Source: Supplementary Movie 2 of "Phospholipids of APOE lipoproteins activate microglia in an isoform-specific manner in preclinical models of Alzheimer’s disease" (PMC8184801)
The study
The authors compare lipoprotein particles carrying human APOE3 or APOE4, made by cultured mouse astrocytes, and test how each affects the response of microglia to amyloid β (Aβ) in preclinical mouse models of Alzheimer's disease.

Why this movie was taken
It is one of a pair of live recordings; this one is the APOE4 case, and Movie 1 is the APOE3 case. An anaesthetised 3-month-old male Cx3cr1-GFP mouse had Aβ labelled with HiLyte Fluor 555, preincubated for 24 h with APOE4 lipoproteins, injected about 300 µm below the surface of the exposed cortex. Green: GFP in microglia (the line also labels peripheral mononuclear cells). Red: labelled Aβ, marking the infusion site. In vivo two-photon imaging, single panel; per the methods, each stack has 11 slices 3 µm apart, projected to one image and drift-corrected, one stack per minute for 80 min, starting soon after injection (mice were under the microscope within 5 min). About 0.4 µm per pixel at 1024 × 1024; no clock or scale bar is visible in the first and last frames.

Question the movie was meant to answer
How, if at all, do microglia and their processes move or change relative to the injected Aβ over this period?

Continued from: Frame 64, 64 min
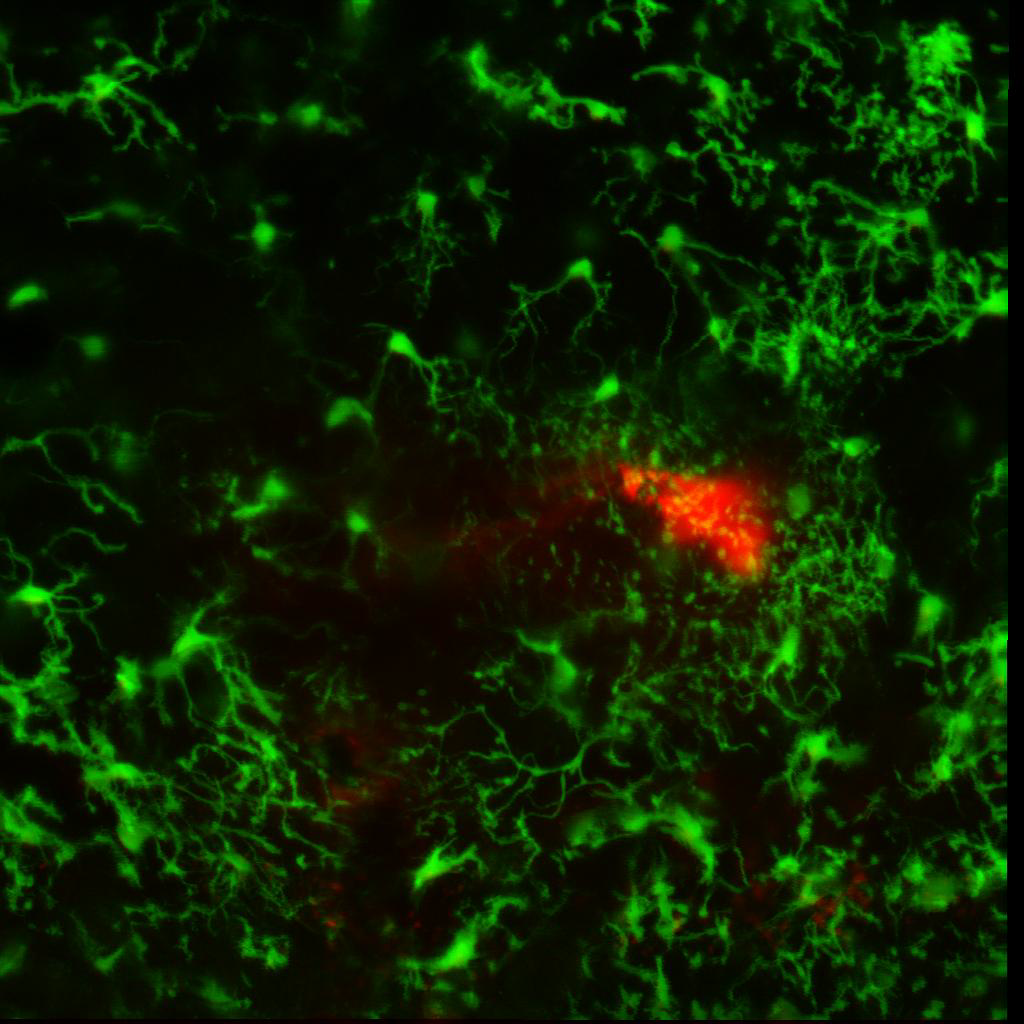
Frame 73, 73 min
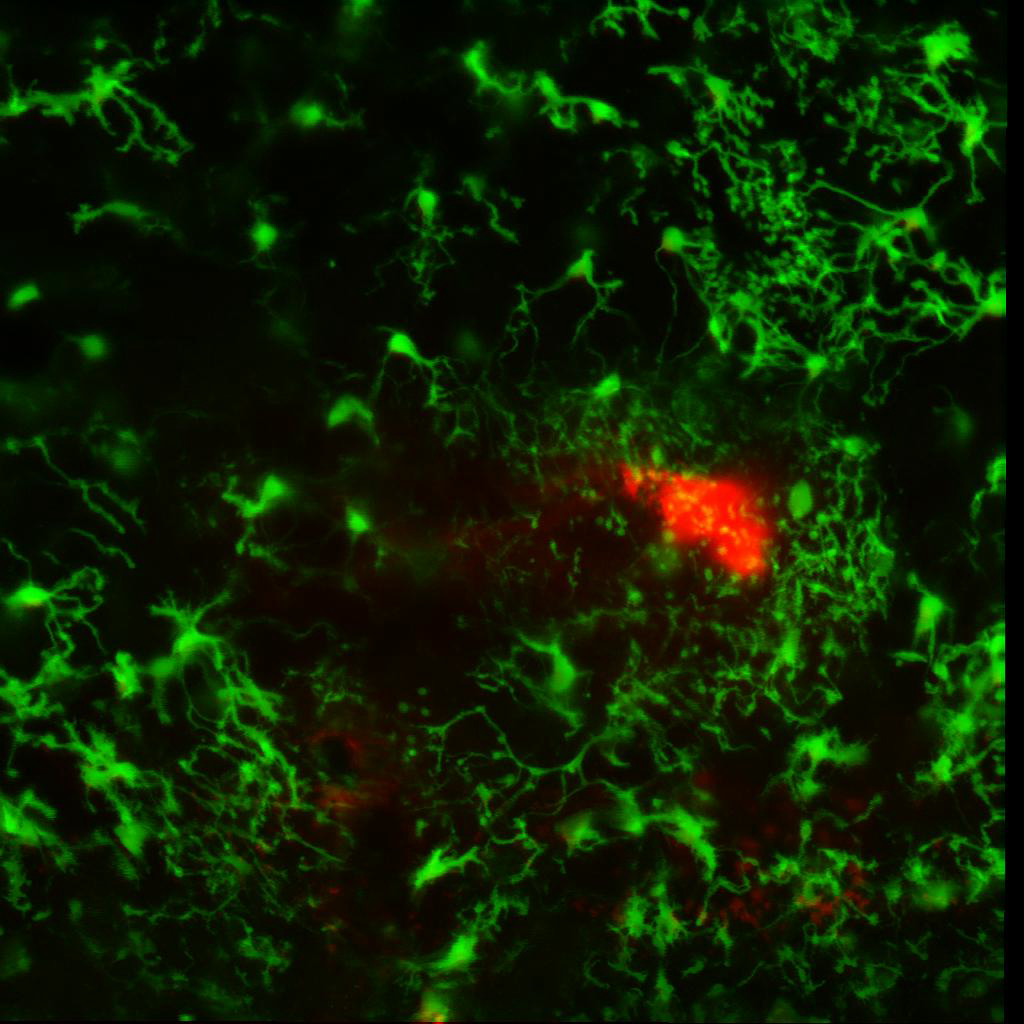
Microglia on the deposit's upper outer side complete their convergence, then redirect most of it away from the Aβ. The bright focus advances about 10 µm farther and processes pack into a dense brush around it by about 67 to 68 minutes. From 69 minutes the brush opens into a fan, leaving a compact, soma-like node that stays at the place the focus had reached. That fixed position favours a tight bundle where processes from several cells meet, although a cell body shifting into the sampled volume is possible.

From about 69 to 73 minutes, bulbous tips from cells above instead gather in the gap between those cells and the node, more than doubling the GFP-positive area there. Such rapid reassembly suggests that the attractant, perhaps ATP, is transient or has shifted source. Toward the deposit, the loose tips of 64 min resolve into two thin processes that still join the node to the arbor of the deposit-bordering cell at 73 min, so a slender link toward the Aβ remains.

At the Aβ, fewer tips overlie a more solid-looking signal, through withdrawal or changed depth or brightness. The bordering cell's branches toward the outer mesh look fuller, without clearance.

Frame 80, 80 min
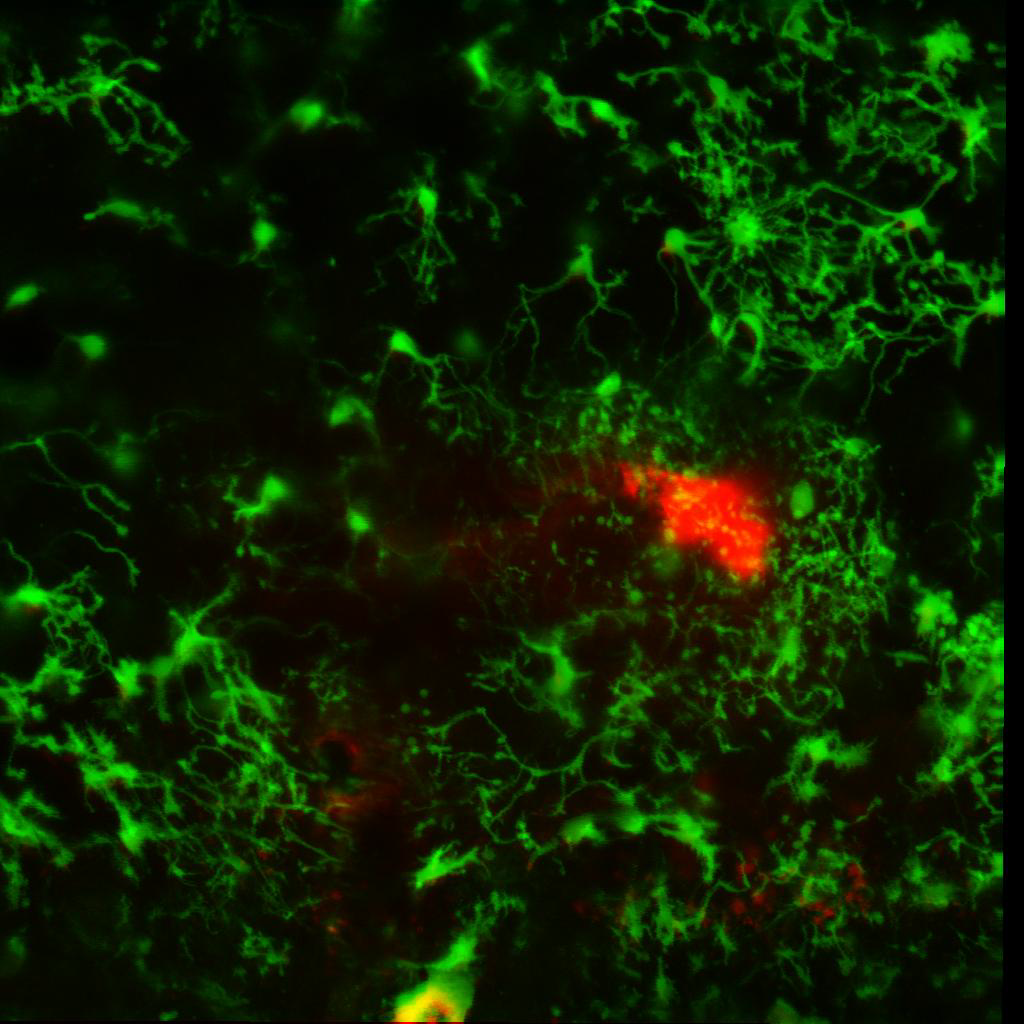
Microglia on the deposit's upper outer side finish redirecting their processes, packing them into a single star-shaped focus in the gap they had begun to fill. Bulbous tips crowd there through 75 minutes, align into a radial rosette by 77 to 78, then condense into a bright core by 80. Surrounding somata stay in place, so the core is probably massed tips, as when microglia wall off a small injury by P2Y12-guided extension; no labelled Aβ is evident there. The earlier soma-like node keeps its position and only dims from 78 to 80 minutes, still a hub where several processes meet. Its thin links to the deposit-bordering cell are lost by about 75, but from 77 the node sends out a new process, about 15 µm long by 80, that reaches that cell's arbor again.

At the Aβ, plump tips crowd the upper flank, but no shell closes and the compact outline persists. A distant body grows bright in both channels at the field edge; autofluorescence or spectral overlap could explain this, so it does not show uptake. These microglia can thus concentrate processes within minutes, yet their response to the APOE4-preincubated Aβ remains partial and process-led; APOE4's contribution needs the APOE3 comparison.

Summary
Microglia keep their cell bodies in spaced territories and respond first by remodelling their processes. In other work, ATP or ADP acting through P2Y12 draws these tips to injury (PMC7840491). At 0 min, a GFP-positive mesh already flanked the labelled Aβ, so the response probably began before recording. More tips overlay the Aβ by 15 min, overlap levelled off by 25 min, and it had fallen by 73 to 80 min. The outer mesh thinned and refilled in step with the Aβ signal, so that change was probably sampled depth. Meanwhile a few processes kept growing toward the site. One from a farther cell reached the deposit's inner-end microglia by 34 min, a second followed at 38 to 46 min, and tips crossed the Aβ strand into the GFP-poor zone from about 20 to 60 min. These persisted to 80 min. Nearby somata mostly held position, and the compact Aβ persisted.

Away from the Aβ, single cells repeatedly tangled and reopened their arbors, at about 27, 40 and 52 min. By 64 min, neighbouring arbors met at a shared site; from 69 min most tips redirected, forming a rosette by 77 to 78 min and a dense core by 80 min.

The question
Microglial processes flank the injected Aβ and extend around it in small numbers, but they do not increase their cover of it lastingly, close a shell or migrate toward it as cell bodies. Comparing moments when the Aβ was similarly bright, and so probably at similar depth, GFP signal over the deposit is about a fifth higher at 34 to 50 min than at the start and less than a tenth higher at 69 to 80 min. Tips beyond the strand rise from almost none and hold. In the companion APOE3 recording, by contrast, processes form a radial halo and GFP signal over the Aβ rises by about three quarters, while labelled Aβ dims by nearly 30%. In brain slices, microglia of APOE4 mice also moved processes more slowly toward Aβ (PMC10929239), although there the microglia themselves carried the genotype. Projected stacks with depth changes cannot establish contact, uptake or small losses of Aβ. With one animal per recording and a needle wound in each, the weak engagement fits an APOE4 effect but cannot be attributed to it.

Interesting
1. Several microglia converge, redirect and pack tips into a rosette without evident Aβ (58 to 80 min). A brief ATP source from a stressed cell, vessel leak or imaging damage could explain this. I am confident of the convergence, not its cause. An ATP sensor, P2Y12 blockade and lower laser power would test it.

2. A rounded GFP-positive body beside the Aβ's outer flank is blurred and faint at the start, then brightens and sharpens, most clearly after 35 and 69 min, shifting by several micrometres at most. It is more likely a cell coming into the sampled depth than an arrival, though slow movement of a microglial soma or blood-derived mononuclear cell is possible. My confidence in arrival is low. Full z-stacks and a Ccr2 reporter would help.

3. A dark, round gap far from the deposit is present from the start with a faint partial rim in the Aβ channel; the rim brightens after about 69 min, when the sampled depth also shifts. Aβ might be spreading along a vessel wall or the needle track, although autofluorescence or depth could explain it. My confidence is low. A vascular dye and injections of unlabelled Aβ would distinguish these.

